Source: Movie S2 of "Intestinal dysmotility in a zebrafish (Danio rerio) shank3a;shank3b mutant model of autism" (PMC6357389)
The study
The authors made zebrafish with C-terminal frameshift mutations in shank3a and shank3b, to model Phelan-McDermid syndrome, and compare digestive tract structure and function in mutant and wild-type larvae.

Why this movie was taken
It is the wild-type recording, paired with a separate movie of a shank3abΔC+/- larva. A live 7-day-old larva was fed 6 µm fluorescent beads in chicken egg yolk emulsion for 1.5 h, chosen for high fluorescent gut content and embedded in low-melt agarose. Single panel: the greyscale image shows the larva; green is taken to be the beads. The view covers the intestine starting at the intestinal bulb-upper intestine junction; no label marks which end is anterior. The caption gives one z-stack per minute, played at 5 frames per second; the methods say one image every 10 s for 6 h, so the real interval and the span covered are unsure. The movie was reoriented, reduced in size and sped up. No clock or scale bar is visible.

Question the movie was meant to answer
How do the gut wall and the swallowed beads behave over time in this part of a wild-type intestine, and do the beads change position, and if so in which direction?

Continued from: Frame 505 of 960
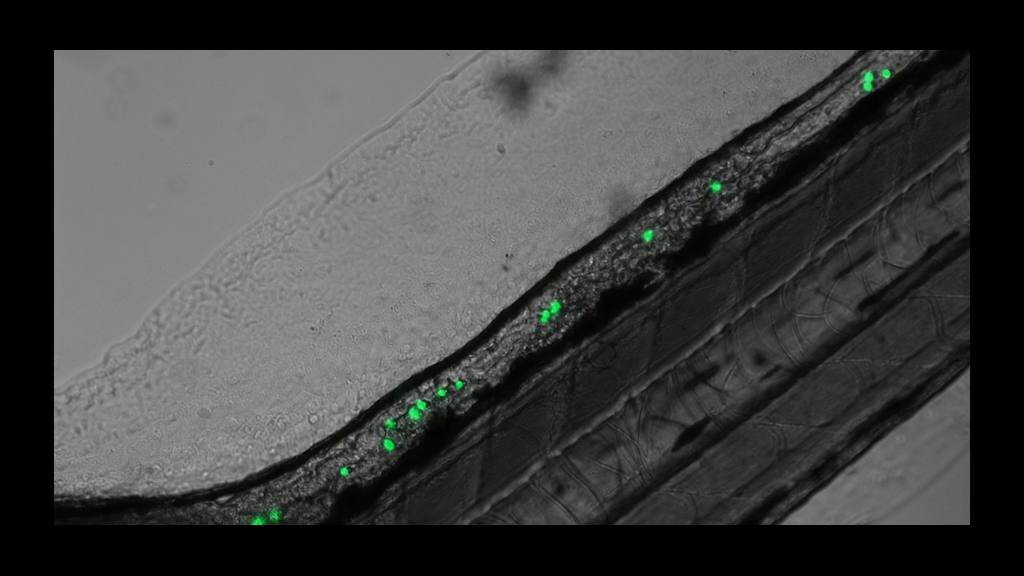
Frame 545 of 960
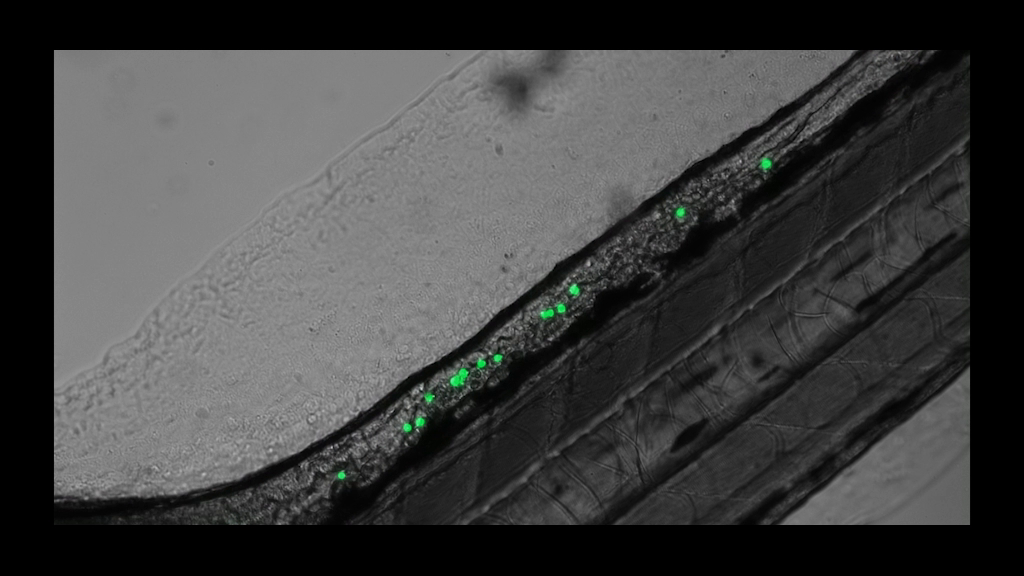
The intestine now carries its leading clump out of the recorded stretch while contents nearest the flare go back. The clump and both middle beads advance, slip back together, then advance again. This time the front middle bead swings most, so the rocking is strongest there, not at the far end. The middle beads then mostly hold their gain while the clump reaches the edge of view, rocks back once and finally leaves, with the trunk still. The gut behind it looks narrow and lengthwise-folded, so local circular contraction probably drives this exit.

Nearer the flare, the trailing beads advance in small steps with one slip back, closing on the compact group, whose front bead edges away. The narrow gut between them refills into crumpled folds, probably because the wall relaxes and accepts contents. The last trailing bead stays put, while the two bead signals behind it retreat out of view. No squeeze is visible there, so a backward wave or bulb-side relaxation could explain that split. Transport remains net away from the presumed bulb, except at its entrance.

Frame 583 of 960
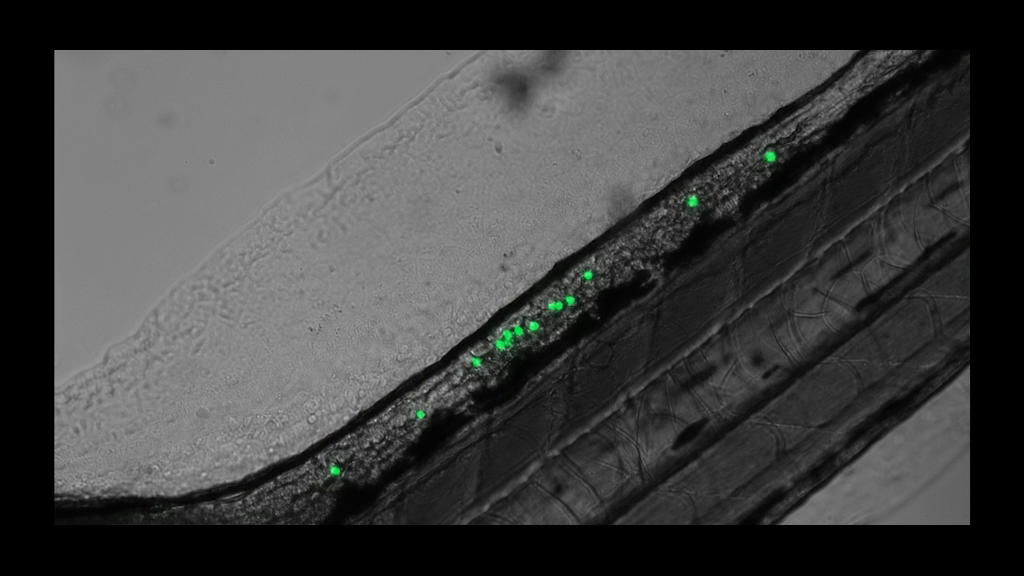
The intestine twice squeezes between neighbouring beads of the trailing string, driving most forward and stranding one behind. The rear two trailing beads first separate. The rearmost then drops back beside the last bead while its neighbour advances, leaving narrow gut with lengthwise folds between them. Only one of that pair remains visible later; the other has left view or lies behind it. The stretch refills into crumpled folds, and the string ahead creeps forward, apart from one shared slip-back. Another split follows farther from the flare: the new rearmost bead falls back while those ahead advance, with the same fold change between. Opposite movements from one narrowing strengthen the case for local circular contraction. Its farther position the second time could reflect a travelling wave or a separate contraction.

Near the flare, the slit between gut and ventral wall reopens before and during the second split, so the gut probably narrows there too. The string closes on the compact group, which advanced early and then stayed almost still, so contents accumulate. Both middle beads make almost no lasting gain beyond a small late step by the rear one, suggesting pressure fades with distance. The last bead makes almost no net gain. Squeezing thus combines mixing with net transport away from the presumed bulb.

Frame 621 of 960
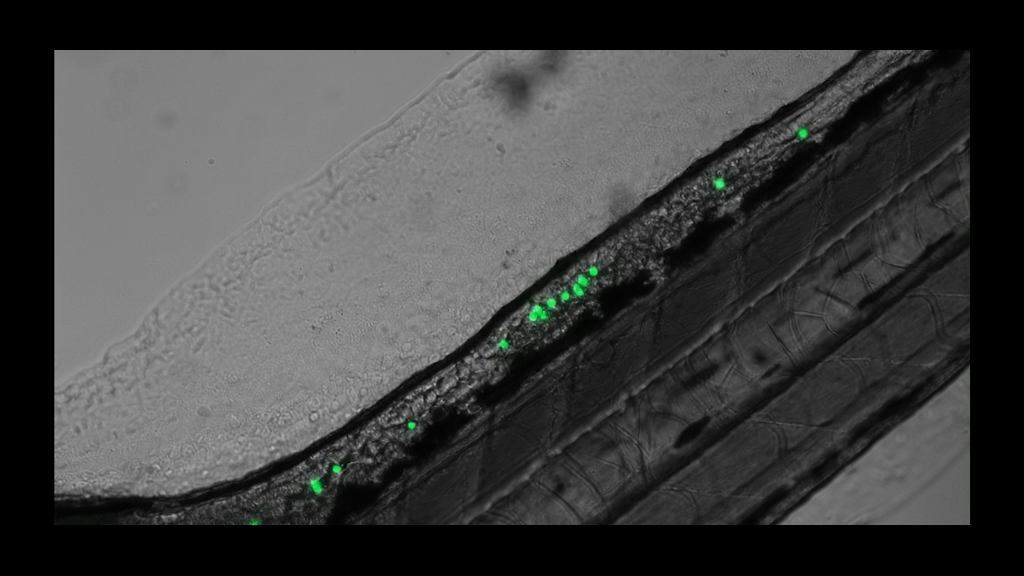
The intestine packs the string of contents against an almost immobile front, probably by squeezing just behind it. The string's front bead barely moves, while its rear beads slip back once, then advance in steps and close up. Behind them the ventral body wall increasingly dips inward, and it bulges around the packed beads. That shape strengthens the case for circular contraction behind the contents, although the muscle is still unresolved. The stranded bead drops back early and then holds, so the gap widens and no push reaches it.

Farther along, the rear middle bead rocks, advancing, falling back sharply and then jumping forward again, while the string's front stays still. The front middle bead stays nearly still until that last jump, when both advance together, so this drive is local too.

Near the flare, the last bead rocks for no net gain. A larger signal, probably clustered beads, enters and advances steadily to its side, with another following. Supply therefore outpaces clearance here, while net transport remains away from the presumed bulb.

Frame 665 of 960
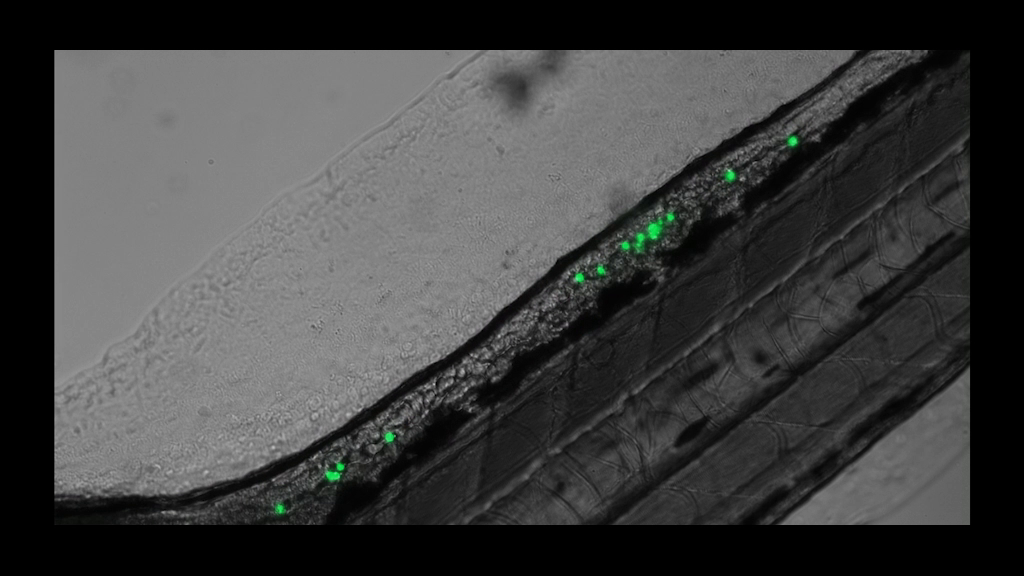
The intestine finally releases the packed string, which travels away from the flare as a near-unit. At first its rear creeps up while the front hardly moves. The front then advances faster and faster without a visible backslip, so the hold-up last time was temporary. Two beads lag behind the rest but follow.

Behind the string, the gut narrows into lengthwise folds midway, then refills with crumpled ones as the advance continues. Circular contraction probably started the push, but the late advance needs another drive, such as a contraction moved closer or relaxation ahead; neither is resolved.

The stranded bead rocks and drifts back, so the stretch between it and the string empties of beads, again fitting a squeeze that sends contents both ways. Near the flare, the clustered beads close on the nearly still last bead, and another follower advances unevenly.

Farther along, the rear middle bead slips slightly then advances, while the front one edges back, so pressure meets resistance there. Local mixing persists, with strong net transport of the string away from the presumed bulb.

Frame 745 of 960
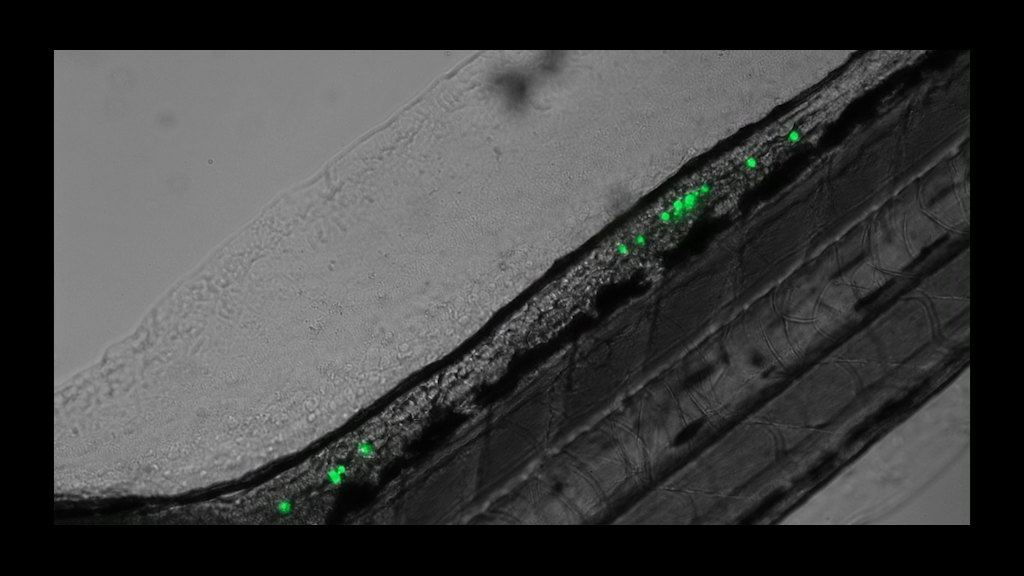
The intestine spends what is left of its push on the string, then goes nearly quiet, with contents packed toward a front that hardly yields. The string and its two followers advance quickly at first, then in shrinking steps, and end almost still. The rear middle bead moves with them, while the front middle bead edges forward and then returns almost to its start. All the gaps along this row therefore shorten, which supports resistance ahead, such as higher muscle tone or narrow, folded gut there.

Behind the string, the folds blur during the fast advance and then stay crumpled, so no lasting constriction holds the gain; low back-pressure or friction against the wall probably does.

The stranded bead nudges forward, then drifts back toward the nearly still cluster and dims, probably by sinking out of focus. The bead-free stretch widens, with no visible squeeze there, so slow backflow or bulb-side relaxation is as plausible as contraction. Net transport of the string remains away from the presumed bulb, but slowly.

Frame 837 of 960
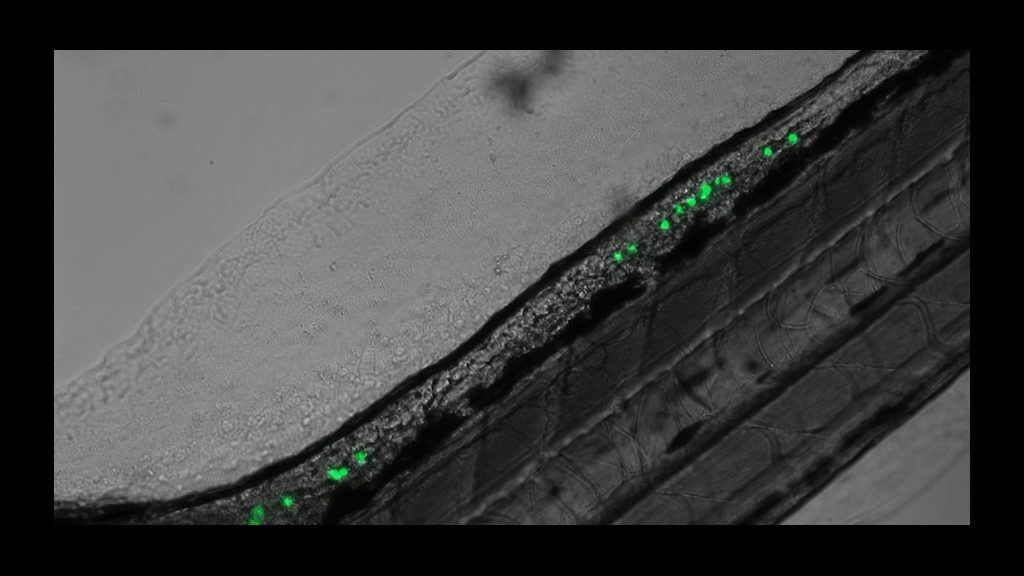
The intestine stays nearly quiet for the first half, then unpacks the string from its front. The leading beads advance in two quick steps while the rear bead and its two followers hold or slip back, so the string lengthens and separate beads show along it. Just before the second step, both middle beads and the string's front drop back sharply and then rebound, so push and return continue at the far end. A squeeze behind the string should have moved its rear too, so the drive probably lies within or ahead of it: slight circular contraction around it, or relaxation ahead that accepts contents. No clear narrowing decides this, and the folds behind stay crumpled.

The rear middle bead advances with the string's front, closing on the front middle bead, which twice moves a little ahead but returns almost to its start. Resistance there therefore persists. The final slip-back is small and may include slight drift of the larva.

Near the flare, the stranded bead, cluster and last bead nudge forward, then fall back, gaining little or nothing. Another bead signal enters behind them. Supply and local mixing continue, with net transport away from the presumed bulb limited to the string's front and the rear middle bead.

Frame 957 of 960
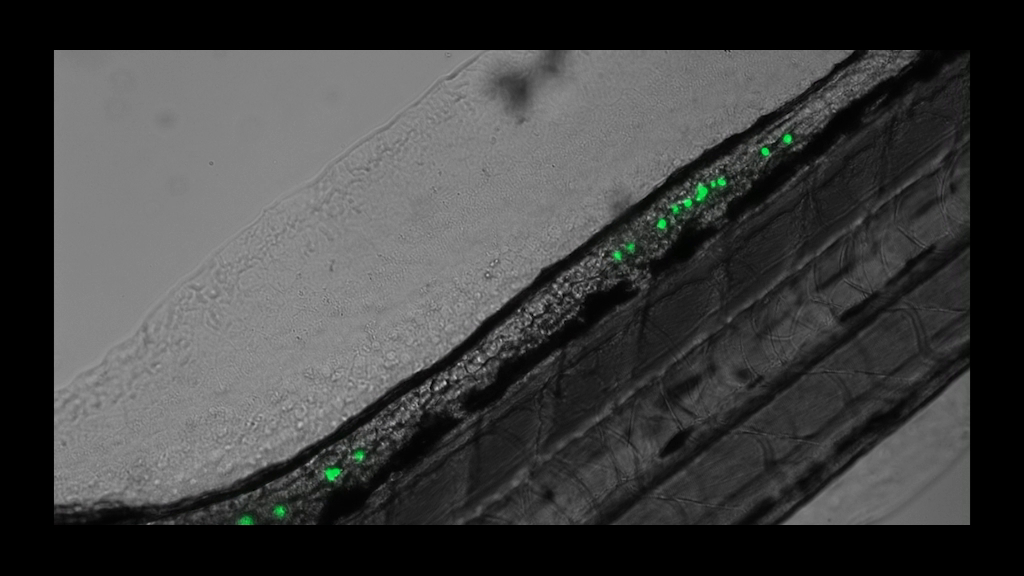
The intestine ends the recording nearly quiet, with its contents held rather than propelled. The string, its two followers and both middle beads keep almost the same order and spacing and finish only slightly nearer the flare. The melanophores and trunk detail beneath the gut also shift or change focus a little, so much of this small slip may be larval drift. The bead-free stretch stays wide and crumpled while its dark seams, probably apposed folds, sharpen, and no narrowing develops there, consistent with little circular muscle activity.

The two rearmost bead signals nudge forward, hover, then retreat furthest, mostly late, while the stranded bead and cluster barely follow. Local backflow or bulb-side relaxation could cause this.

Earlier gains by the string therefore persist without visible contraction, probably because back-pressure is low. Across the movie, this wild-type gut mixes by local push and return, with intermittent net transport away from the flare, vent-ward if that is the bulb side.

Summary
In this wild-type larva, the intestine mixes its contents by local push and return, and net transport builds up in bursts. The movie holds 200 distinct stacks, about 3.3 h at the caption's one per minute; because the interval is unsure I give movie frames. By frame 265, beads had moved away from the flared end, almost certainly the bulb side, while separate stretches moved out of step. Stepwise pushes (by frames 337 and 419) alternated with rocking and near-quiet periods, and the leading clump left view by frame 545, having travelled about eight gut widths. Contents split in opposite directions near the flare around 453 and farther along around 505-583, mostly across narrowed, lengthwise-folded gut. The main string packed behind a stalled front by 621, travelled onward by 665, slowed by 745 and then mostly held its gain to 957.

Narrow, lengthwise-folded gut refilling into crumpled folds suggests circular muscle contracting and relaxing. In zebrafish of about this age, muscle calcium signals begin on the oral side of the contents and spread both ways, alongside a weaker rhythm of roughly one to two cycles per minute [PMC8821699]. Nerves, pacemaker cells and muscle are not resolved here, so their control is inferred.

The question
The movie answers this largely. The beads clearly change position: they rock both ways but on balance move away from the flare. The larva also slides that way, mainly between frames 345 and 380, but by less than half a gut width, far less than the main bead gains. Frames 1, 265 and 419 show the leading beads advancing and new ones entering; 583 and 957 show the main string's later gain. The rearmost beads gained little and sometimes retreated out of view.

The wall repeatedly changes its folds and width, most tellingly by 453, 505 and 621. A shallow bulge of the ventral wall moves with the main string, but too slowly to be a contraction wave; the wall probably yields to its contents. No constriction is followed along the gut, and one stack per minute would miss most waves of the known rhythm.

Direction is most likely vent-ward: the flare is unlabelled, but the companion mutant recording has a matching flare at the same end, and its caption places its beads at the bulb-upper intestine junction. Those beads hardly move in that recording, a contrast with this larva, but one animal of each kind cannot establish a mutant difference. Bead identities are inferred and physical speeds cannot be given.

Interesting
1. Narrow gut separates neighbouring beads in opposite directions (around 453, 505 and 583). This could be segmentation-like mixing, or snapshots of a contraction spreading both ways. Moderately sure of the split, less of its cause. Test: fast imaging with a smooth-muscle calcium reporter, with motion maps of wall and beads.

2. Beads stall and pack at particular places (117-141, 621), then move on. This could reflect locally raised tone, opposing flows, or folds and mucus. Fairly sure of the stalling; its cause is open. Test: map where beads stall in several larvae, label mucus, and relax the muscle or silence enteric neurons.

3. Some advances begin at the front of the contents (271, 793-817), while those behind hold or slip back, and gains often persist while the gut is quiet. Relaxation ahead could draw contents onward, with low back-pressure then holding them; an unseen squeeze between the two groups is the alternative. Low confidence, because sampling is coarse. Test: image inhibitory motor neuron and muscle calcium together, and block nitric oxide synthesis.

